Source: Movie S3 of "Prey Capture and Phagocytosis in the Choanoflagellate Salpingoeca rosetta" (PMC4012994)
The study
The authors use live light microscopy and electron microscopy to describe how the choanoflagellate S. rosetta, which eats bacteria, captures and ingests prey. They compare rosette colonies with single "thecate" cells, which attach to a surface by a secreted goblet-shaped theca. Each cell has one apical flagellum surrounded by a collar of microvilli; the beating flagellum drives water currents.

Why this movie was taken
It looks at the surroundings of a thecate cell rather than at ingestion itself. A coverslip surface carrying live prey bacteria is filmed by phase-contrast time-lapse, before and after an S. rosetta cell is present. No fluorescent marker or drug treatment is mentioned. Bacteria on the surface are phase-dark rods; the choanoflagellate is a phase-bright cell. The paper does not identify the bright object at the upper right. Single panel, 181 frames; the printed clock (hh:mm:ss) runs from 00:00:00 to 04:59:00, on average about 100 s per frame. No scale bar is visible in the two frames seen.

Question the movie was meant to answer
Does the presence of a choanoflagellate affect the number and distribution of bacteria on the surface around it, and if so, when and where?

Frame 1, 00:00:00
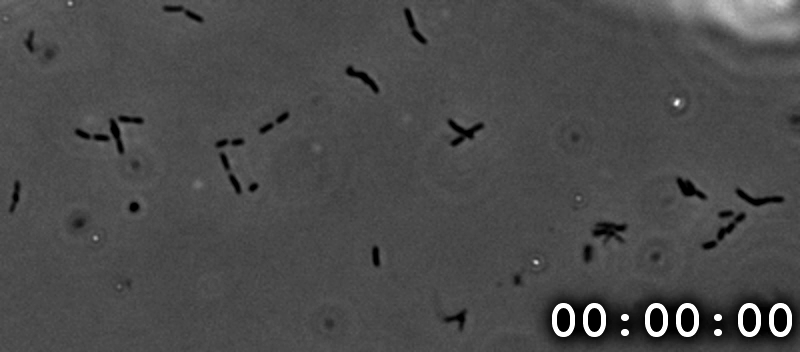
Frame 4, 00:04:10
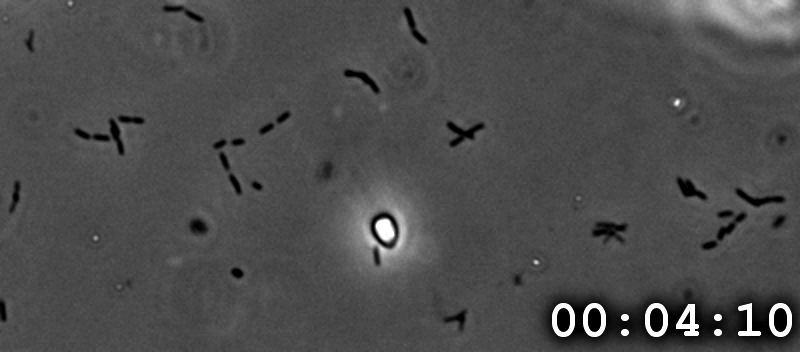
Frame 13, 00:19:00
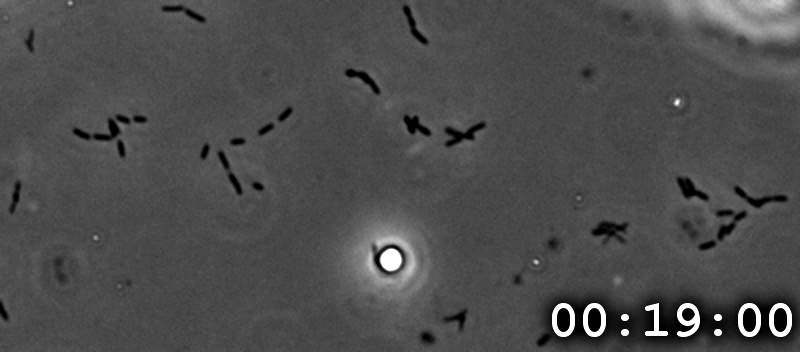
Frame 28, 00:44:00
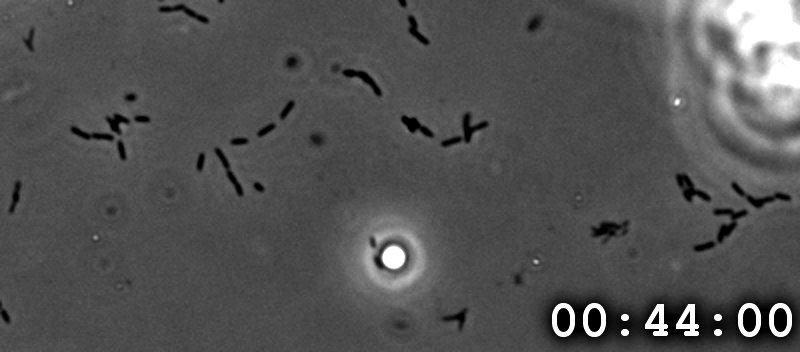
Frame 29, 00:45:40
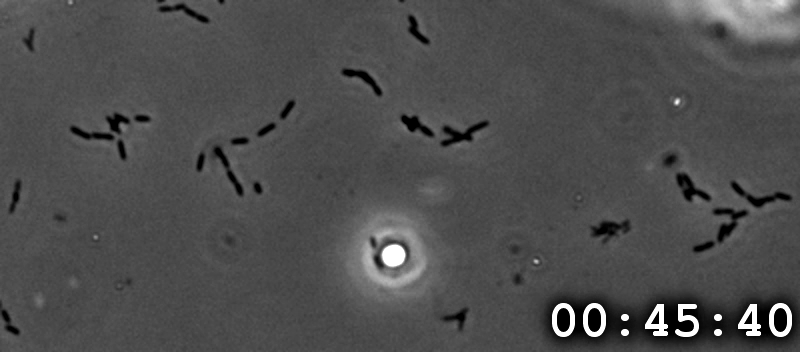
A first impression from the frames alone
The lopsided outer belt forms around bacterial sites that were occupied before the predator's crowd existed. Seen: two dark groups inside the late belt keep almost the same positions for nearly the whole movie. One sits at the first-frame chain. The other is the clump delivered by 00:14:00, and it is still there at 04:59:00. Rods later gather around and between these two sites, while the far left stays sparse. Inference: the belt's shape may record old anchors or adhesive residue rather than a tilted feeding current, with the predator raising supply and earlier residents setting where bacteria stick. Against it: the old left-hand cluster sites did not become comparable foci.

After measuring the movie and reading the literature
No sign old bacterial sites attract later settlers
In one movie of bacteria crowding around a feeding choanoflagellate, 13 of 74 later landings fell close to spots that bacteria had occupied early on, about the 15 expected by chance, though a modest attraction at the two spots of interest could have been missed.

Tests that would settle the mechanism (measured flow, fresh glass, adhesin stain, division tracking) cannot be run on this movie, and the arrival test is weak at the two sites the claim names.

A choanoflagellate settles on glass already carrying groups of bacteria, and over five hours rods crowd around it. The first reader suggested that the lopsided outer belt records where bacteria sat before, because two early groups lie inside it.

The persistence is partly real. The clump moves only about 6 px. The chain breaks at frames 39-40, 24% of its early pixels remain dark, and its remnant shifts about 16 px. Rods attach there, swing and leave. Most other original groups vanish between frames 31 and 50.

The belt is uneven. At 120-190 px from the predator the chain's sector has 11.7 objects per 10,000 px, the left sector 11.4, the clump's sector 6.2 and the right side 5.6. The left sector holds a persistent early rod too, so it does not argue against anchors. Over 12 finer sectors, early coverage does not predict late density (rho -0.24, p=0.46).

The main test compares later landings with random free positions at the same time and distance from the predator. Thirteen of 74 fell within 20 px of an early site, 15.1 expected, with 77% power for a two-fold preference. In the belt it was 4 of 28, 7.6 expected, power 40%. At chain plus clump it was 2 of 74, 1.8 expected, power 24%, rising to 87% for a five-fold preference. So a strong pull is unlikely and a modest one stays open. The landings do recover the predator's gradient, apart from a rise at the far edge. Of 20 audited landings about 12 looked clean, about 6 could be short moves and 2 were wrong.

Some results lean the other way. Late occupancy is above its rotation average at 7 of 10 early sites, near the chain at rank 0.09 and at the right group above all 21 rotations. Landings lie slightly nearer current rods than expected. Residents that stayed or divided could produce the first of these; that was not tested.

The best account, inferred, is radial settling plus shuffling and division; an uneven current is the main rival. The source paper reports the accumulation and shows this field in Figure 3, without discussing old sites in the passages read. Psl trails that draw repeat visits are known in Pseudomonas aeruginosa. Neither other movie can test repetition. Score low.

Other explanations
1. Early anchors or adhesive residue set the belt. For: the clump and chain remnant persist and rods attach at the remnant; chain surroundings are above rotation mean at rank 0.09, and the right group's at 0 of 21. Against: no arrival excess at persistent, vacated or belt sites; the clump's and X's surroundings are not rich. A 5-fold preference at chain plus clump is unlikely (power 0.87); a 2-fold one is not excluded (power 0.24). About 10% as main cause.
2. Uneven or tilted current. For: two-fold differences between sectors at equal radius. Against: nothing direct; flow is invisible at about 100 s per frame. About 20%.
3. Measurement artefact. Drift is under 2 px, the clock and bright corner are masked, r<60 px is excluded; but 2 of 20 audited arrivals were wrong and about 6 may be moves, which dilutes the test. As cause of the column itself about 5%.

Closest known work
Nearest opened: PMC4012994, same movie: accumulation around the cell is reported; left over is only the column's lopsidedness and the persistence of two groups, and no tie between them is shown.
PMC6215810 (opened by passages): describes the Psl 'rich-get-richer' mechanism in P. aeruginosa, citing Zhao et al. 2013; same idea, but tracked surface movement, a different bacterium and no predator.
PMC9075953 (opened by passages): Psl trails cited and visit-frequency maps measured; same differences.
PMC11263347 (not opened, abstract only): flow controls colonization patterns on surfaces; no protist.

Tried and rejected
The first arrivals detector could count small shifts of residents and was dropped. The strict one gave 23 arrivals and 24% power, 3 within 25 px against 5.8 expected. The looser one was adopted; recall not measured, audit in a check. My earlier reading of the left sector as lacking a persistent early site was wrong: (257,184) persists. The arrivals test at r 60-120 gave 3 of 16 within 20 px against 1.8+-1.2 (p=0.24). Ring averages also put 7 of 10 sites above average; they were replaced by rotations, which agree. The early map includes small specks. The first segmentation produced no output. Loss of most original residents at frames 31-50 was not pursued.

